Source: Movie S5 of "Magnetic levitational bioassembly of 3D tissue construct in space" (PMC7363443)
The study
The authors made tissue spheroids from cultured human chondrocytes (chondrospheres), sent them to the International Space Station in sealed cuvettes of thermoreversible hydrogel, and exposed them there to a nonuniform magnetic field in a custom device with permanent magnets. Mathematical models and simulations were made beforehand.

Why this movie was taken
It is the camera record of the space experiment. A cuvette was loaded with about 180 chondrospheres (mean diameter about 0.3 mm). The gel was cooled to turn it liquid and diluted with culture medium containing paramagnetic gadobutrol (10 mM); the cuvette was mixed by hand and put in the device, planned for 1 hour. Action cameras in the device filmed through the transparent chamber wall. Single view of one chamber in ordinary light; no fluorescent marker is used, and the paper does not explain the colours. No clock or scale bar is visible in the frames supplied; frame interval and playback speed are not stated.

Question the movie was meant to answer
How do the chondrospheres behave in the magnetic field in microgravity: do their positions or grouping change, and if so, where and how quickly?

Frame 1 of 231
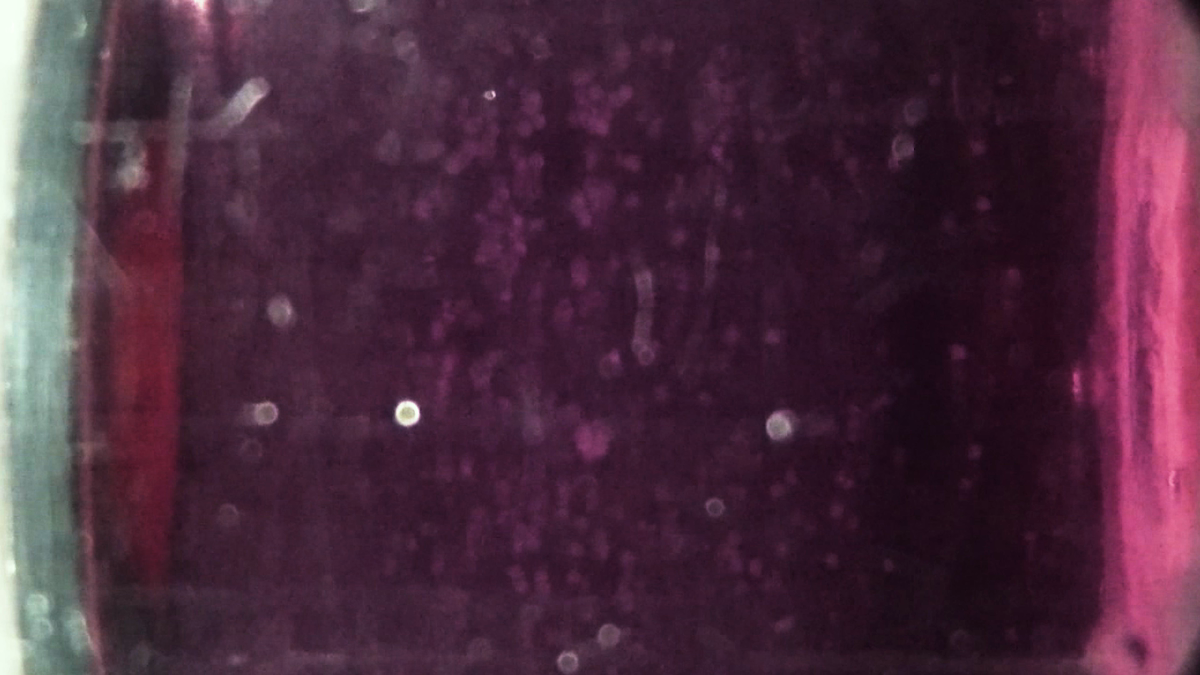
Each chondrosphere is a ball of cultured human chondrocytes, held together by cell-cell adhesion and the matrix they secrete. Such spheroids are known to adhere and fuse when held in contact, over hours to weeks, with articular-chondrocyte spheroids at the slow end [PMC8596109], which is why they serve as building blocks for cartilage. Here the living cells need not steer. Tissue is mostly water and weakly diamagnetic, while gadobutrol makes the surrounding medium paramagnetic, so the nonuniform field should push the less magnetic spheroids toward its weakest region. With sedimentation nearly absent, a modest gadolinium dose, kinder to cells, may be enough. The opposing force is viscous drag, which depends on how fully the cooled gel has liquefied. The experiment asks whether this balance gathers the spheroids, and where.

At this point the chondrospheres are still dispersed, as expected soon after hand mixing: many small rounded bodies, probably spheroids, lie scattered through the depth of the chamber, with no single dominant assembly. Some already sit in loose groups, and one compact lobed patch near the middle may be several spheroids touching; one frame cannot tell adhesion from overlap in depth. The pale rings are probably gas bubbles and the pale streaks marks or bubbles on the chamber wall. A single frame cannot show whether the liquid is still moving after mixing, so early movement need not be magnetic.

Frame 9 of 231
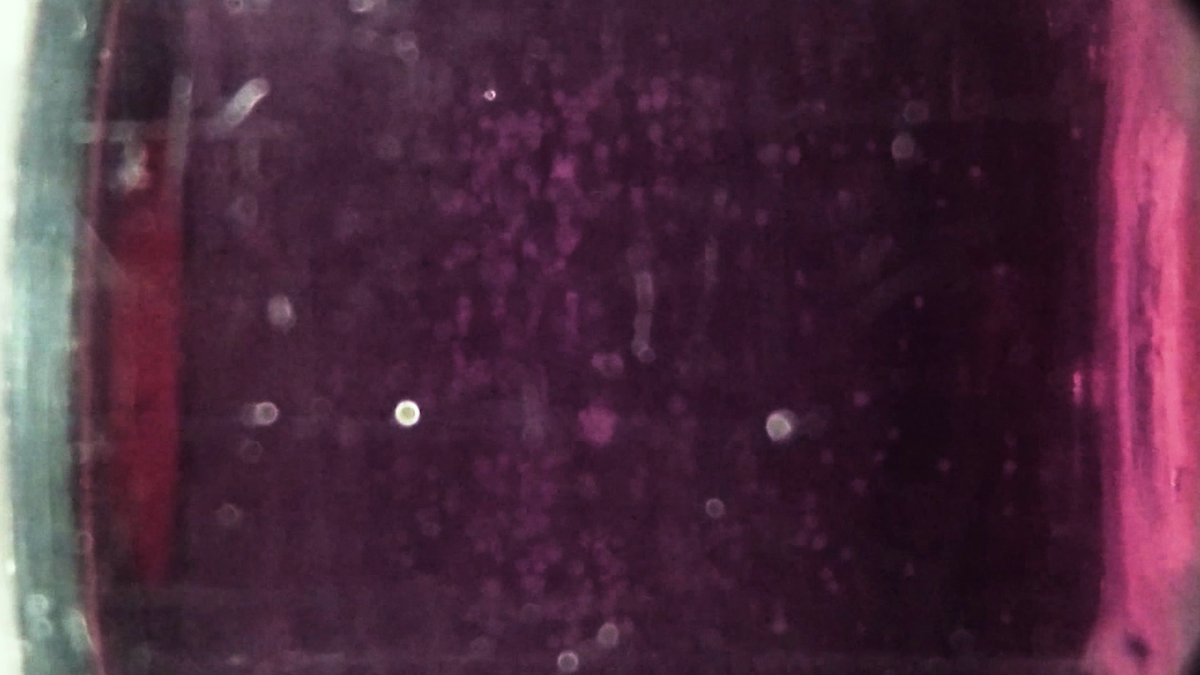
The chondrospheres are now travelling through the medium, so the cooled gel is fluid, and two motions are visible at once. In the main cloud, spheroids on both flanks move inward along the chamber, toward a common plane. The cloud loses about a tenth of its width along the chamber while its extent across the chamber is unchanged. This convergence from both sides is what magnetic forcing toward a field minimum predicts.

Near the bright end wall the spheroids instead turn in two opposite eddies, one in each half of the chamber. They run along the end wall toward the midline, stream inward along it at over half a spheroid diameter per frame, and some nearer the side walls drift back outward. Liquid is therefore circulating there, and inward travel along the midline cannot be credited to magnetism alone. The eddies may be left over from hand mixing. They could also be driven: in other work an inhomogeneous field set a gadolinium solution convecting [PMC8521529], so unevenly mixed gadobutrol is a candidate.

The central patch moves by more than a spheroid diameter, mostly toward the upper group, without clearly growing, so it is mobile too. The pale rings and streaks stay put while spheroids pass, so these are bubbles or marks fixed to the wall.

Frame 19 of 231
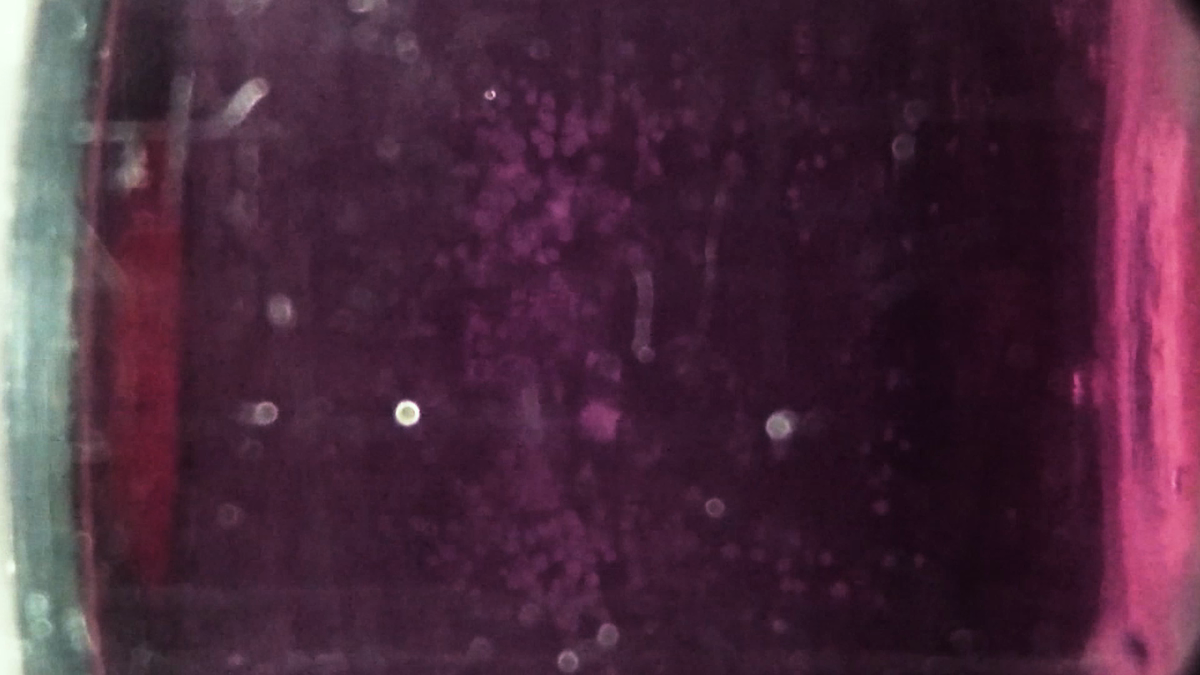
The chondrospheres are crowding into a band across the middle of the chamber, before gathering into a single body. The upper group has drawn together and its brightest part has shifted toward the central patch, while the lower spheroids lie closer together and begin to edge inward by less than a spheroid diameter. Between them, separate spheroids have given way to a fainter, blurred zone, probably bodies overlapping at different depths. The spread along the chamber falls by about a sixth, the spread across it by only about a twentieth, which suggests that spheroids approach the weak-field region faster along the chamber.

Scattered spheroids persist near the bright end wall, where the two opposite eddies keep turning. Some bodies leave the midline stream and join the band; others curve away and go round again, and one travels from near the cloud back toward the end wall. The eddies therefore deliver spheroids to the band, yet a recirculating liquid would not by itself pile them up. Build-up at one plane still calls for a force on the spheroids, and magnetic forcing against viscous drag remains the best candidate.

The central patch nearly holds its place and looks less lobed, but has not clearly enlarged. That could reflect tighter packing or altered overlap, and is not evidence of tissue fusion.

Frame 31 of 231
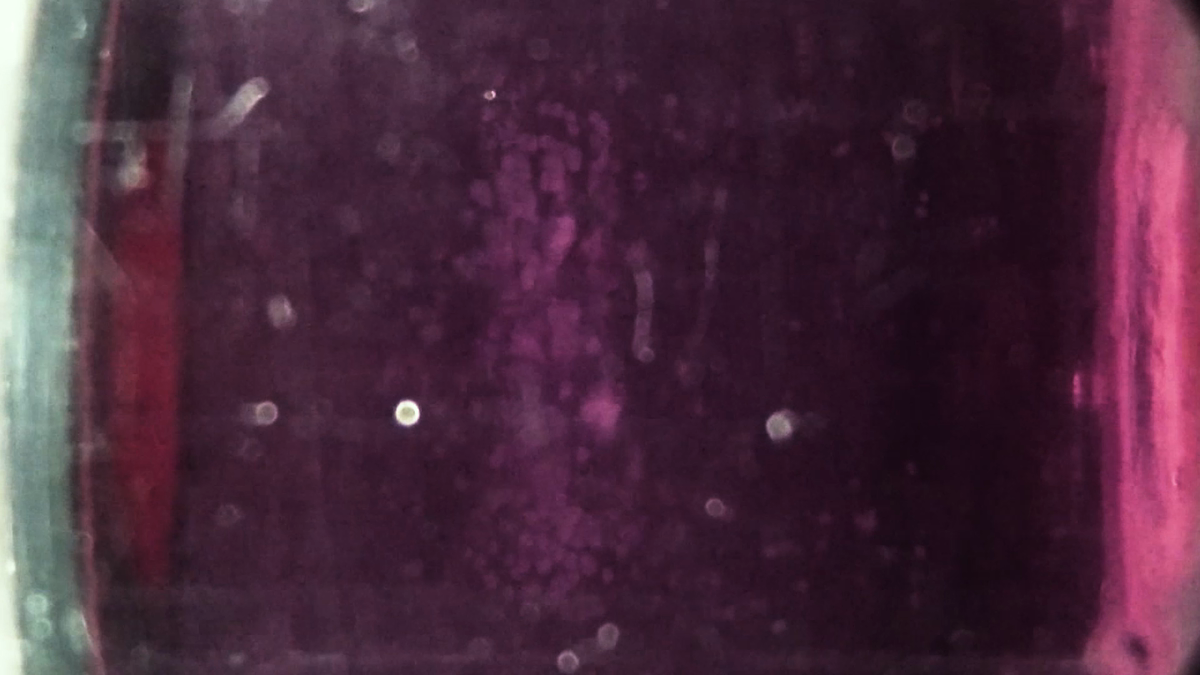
The chondrospheres are still being squeezed toward the chamber's midline, and the band is now a narrow column. The upper group has lost width and its outlying spheroids, while its top edge and brightest part have moved toward the central patch. The lower group has also tightened and creeps inward from the opposite side, about twice as fast as before. The column narrows faster than it shortens, by about a fifth against an eighth, which suggests the magnetic push is stronger along the chamber than across it.

Toward the bright end wall fewer bodies remain, but those that do still loop in the two opposite eddies, and at least one is carried outward along the upper side. Swirling has therefore not stopped. What argues for magnetic trapping is that spheroids reaching the column stay in it while the liquid beside it circulates.

Within the upper group, spheroids now line up in short files along the column. This is probably crowding as they converge, since magnetic interactions between such weakly contrasting bodies should be slight. The central patch has shifted only slightly toward the upper group, and many individual outlines persist, so this is assembly by packing, with no evidence yet of tissue fusion.

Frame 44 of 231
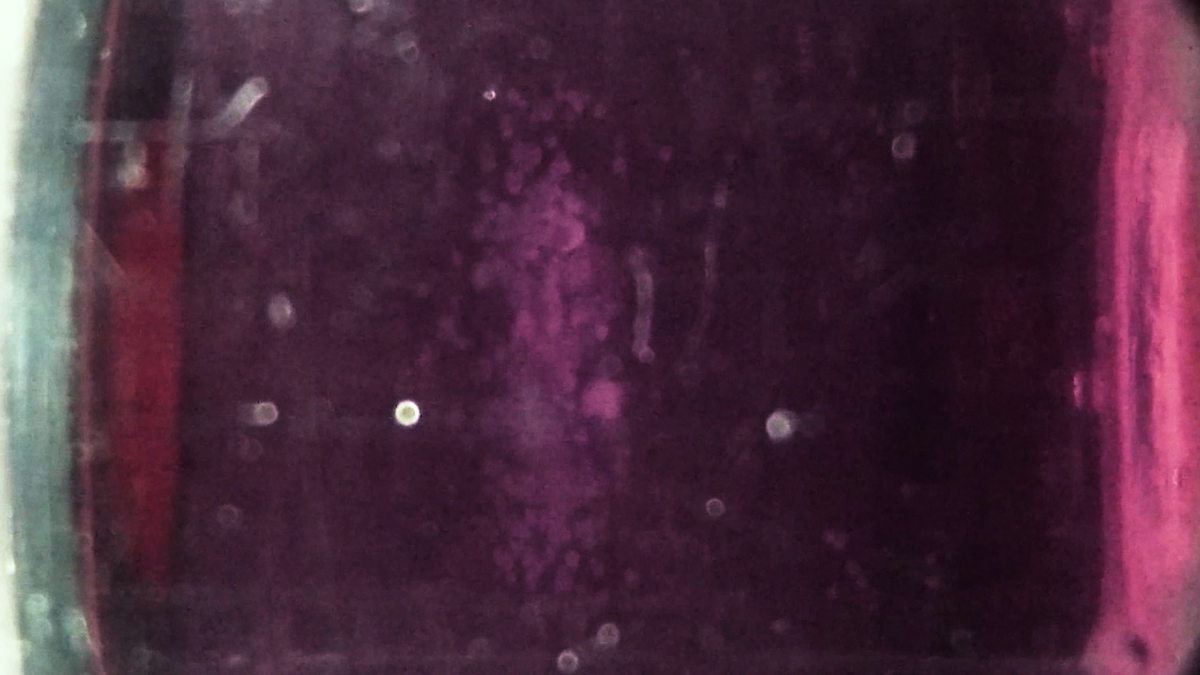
The chondrospheres have moved from gathering into a column to compacting along it. The upper group's dense front has closed toward the midline while its brightest part stays almost in place, so spheroids arriving from behind are packing against those ahead. The gap toward the central patch has filled into a nearly continuous mass. The column still narrows, by about a tenth or slightly more, and shortens by a similar share, so the early lead of narrowing is fading. That fits a weaker push along the column finishing its work later, while spheroids already pressed together resist further narrowing.

The files seen earlier collapsed into the mass and their spheroids rearranged, so they were probably transient crowding, with no firm adhesion yet. Sparse spheroids at the outer edge of the upper group look like late arrivals. Others remain toward the bright end wall, still turning in the eddies.

The lower group tightens and edges inward only slightly. The central patch has become rounder and crept slightly toward the upper group. That suggests tighter packing or a changed orientation; tissue fusion would normally take hours at least.

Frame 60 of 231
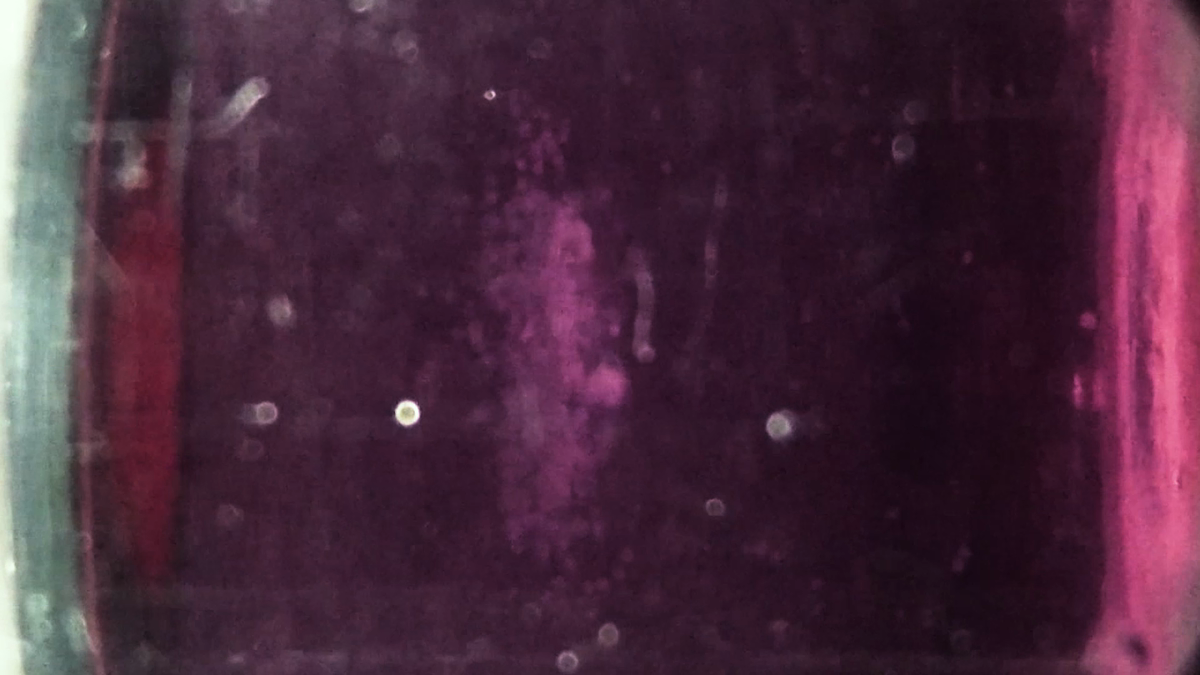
The chondrospheres are now compacting from both ends of the column into one nearly continuous, spindle-shaped assembly. The lower group advances by roughly two spheroid diameters and merges with the mass above it, while the upper dense front retreats toward the midline by a similar distance. The column also narrows, by roughly an eighth to a sixth, close to its proportional shortening. The collapse is now nearly even in both directions. Spheroids once caught in the column are not seen to scatter again, as expected of a trap.

Above the main body, the late arrivals draw into a narrow tail, as expected for spheroids already centred across the column but still travelling along it against drag. The central patch shifts by about a spheroid diameter with the upward-moving lower mass and now abuts the column, so it is probably being incorporated as a preformed cluster. Fewer outlines remain distinct, but closer packing and overlap in depth explain that without tissue fusion.

More than a dozen bodies near the bright end wall are still uncollected. Most circle in the two eddies, and a few peel off along the sides toward the column. Collection there is limited by escape from the circulating liquid as well as by drag.

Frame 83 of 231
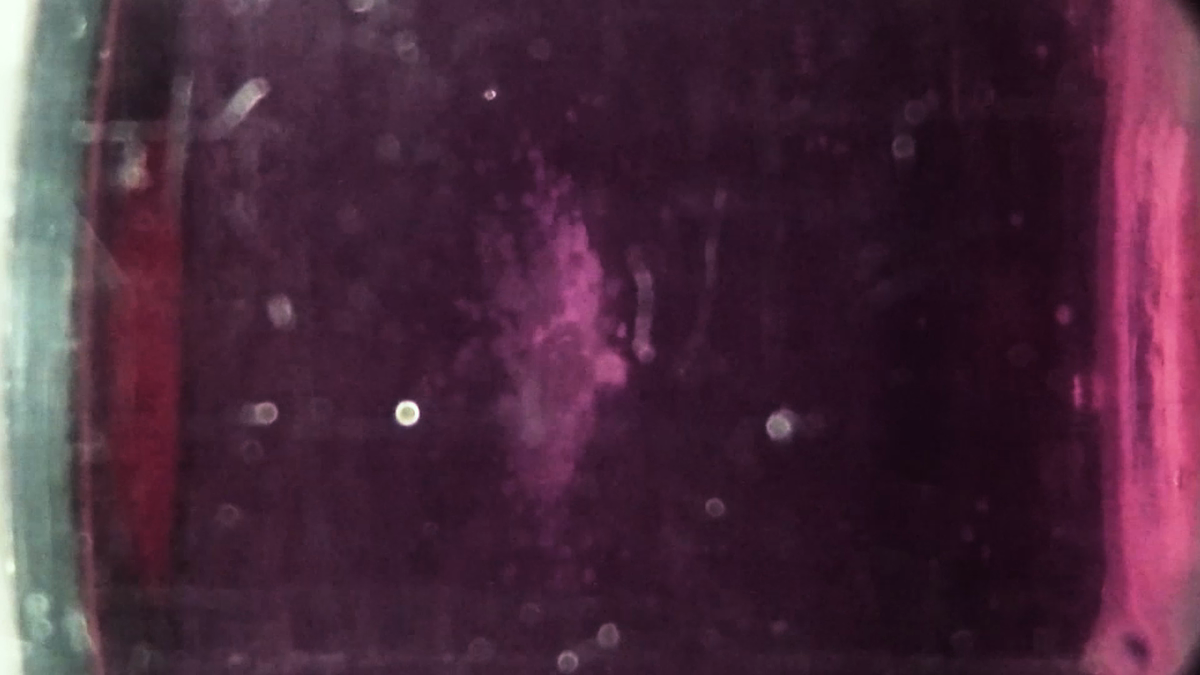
The chondrospheres are still compacting along the column from both ends, and the assembly is becoming a shorter spindle with a broad middle. The lower end withdraws inward by a few spheroid diameters and tapers, while the tail of late arrivals above shortens and joins the main body. The middle narrows least, probably because tightly packed spheroids now resist further squeezing and newcomers must lodge at the ends and flanks.

Where the upper and lower masses meet, a curved border gradually sharpens while hardly moving. It may be the lower mass sliding past the upper one at a different depth, or a gap enclosed by packed spheroids; a trapped bubble is also possible. It is not evidence of fusion.

The central patch rides up slightly with the lower mass but keeps its outline, so it still behaves as a preformed cluster. One probable spheroid creeps inward from the bright end wall, almost on the midline where the two eddies meet and the liquid should be nearly still. On either side of it other bodies keep circling, and some in the upper eddy move outward toward the wall, so the liquid there is still turning and collection from that end remains incomplete.

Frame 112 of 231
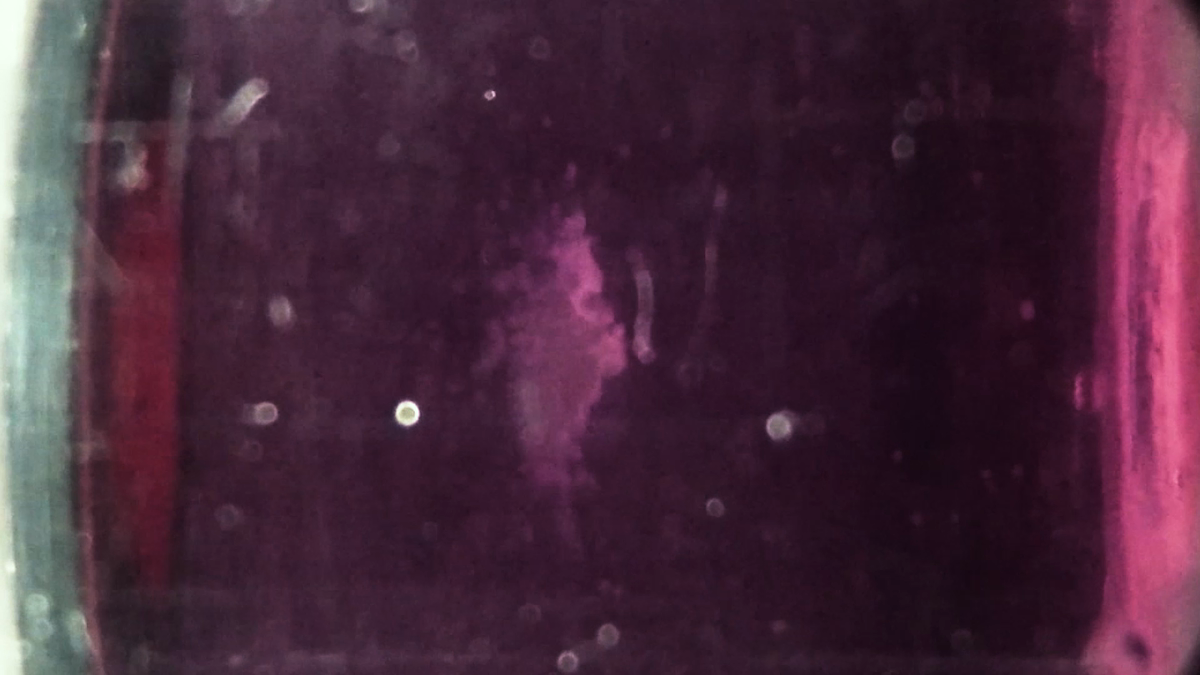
The chondrospheres are now consolidating into one body, through rearrangement inside the mass as well as arrivals from outside. The curved border breaks up and fades as the surrounding spheroids close over it, so it was probably a temporary gap or a sliding face between two masses; a trapped bubble is now less likely. Spheroids that can still shift like this are probably not yet firmly bonded.

The central patch rises slightly and loses its separate outline as a small neighbouring body joins it to the upper mass, leaving a rounded notch on that flank. This is incorporation by contact, and fusion cannot be judged at this resolution.

The upper tail largely draws into the body, while the lower end withdraws less and keeps a faint trail of stragglers. The lone probable spheroid near the bright end wall keeps moving inward at about a tenth of its diameter per frame. About ten smaller or fainter bodies still travel round the two eddies beside it, up the end wall, inward along the midline and back. The currents have clearly not died away. Viscosity should stop a mixing swirl in so small a chamber within minutes, so if the film spans much of the hour something is probably driving it, perhaps the field acting on unevenly mixed or warmed gadobutrol medium.

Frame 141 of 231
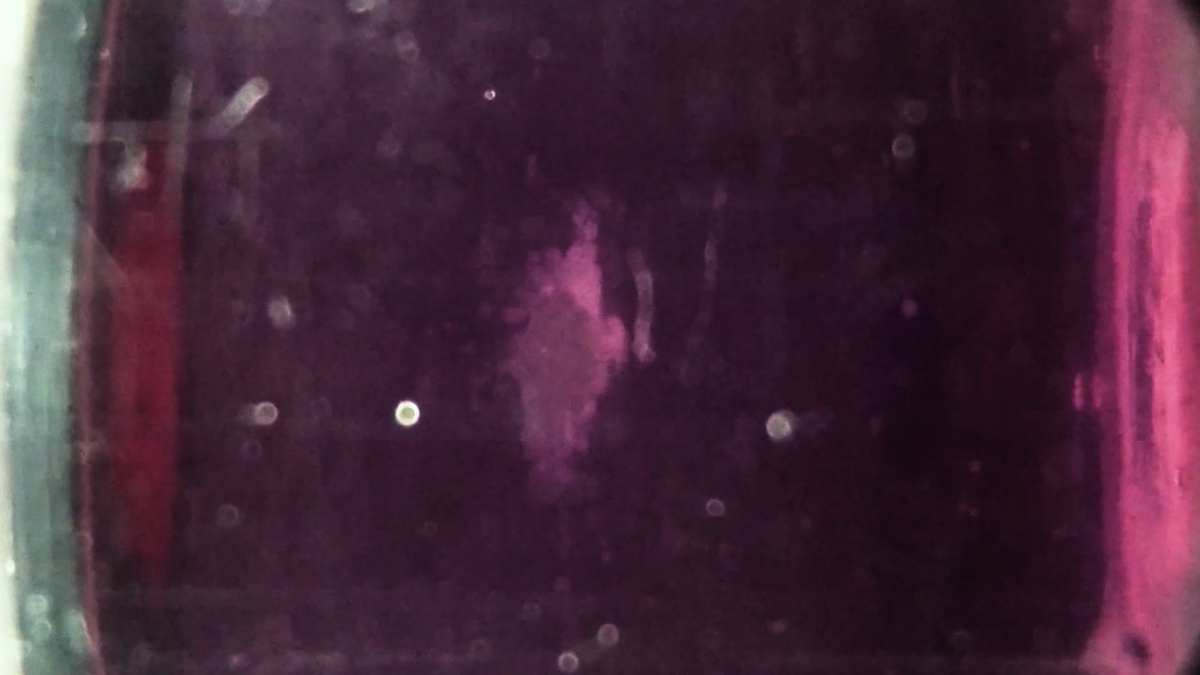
The assembly is now mainly absorbing its loose edge. Spheroids fringing the flank away from the bright end wall settle against the body, sharpening its outline, and the faint lower trail draws in, while the main body hardly shortens. Late arrivals have probably reached a close-packed core that resists further squeezing, although a short knobbly tip persists above.

The flank notch fills early as neighbouring spheroids close around it. Later a rounded border emerges between the duller central mass and the brighter upper one. This revives the idea of two packed masses overlapping or sliding at different depths, so the body may look more unified than it is. Individual bumps remain, with no evidence of fusion.

The lone probable spheroid does not keep its slow pace: it speeds up more than fourfold, smoothly, as it draws away from the end wall along the midline. Smaller bodies on the inner sides of the two eddies stream inward beside it at similar speed. It is therefore probably leaving nearly still liquid at the wall and entering the inward stream the eddies share, with the magnetic push adding to it. Stiff gel holding it back looks unlikely, because liquid circulates all around that corner of the chamber.

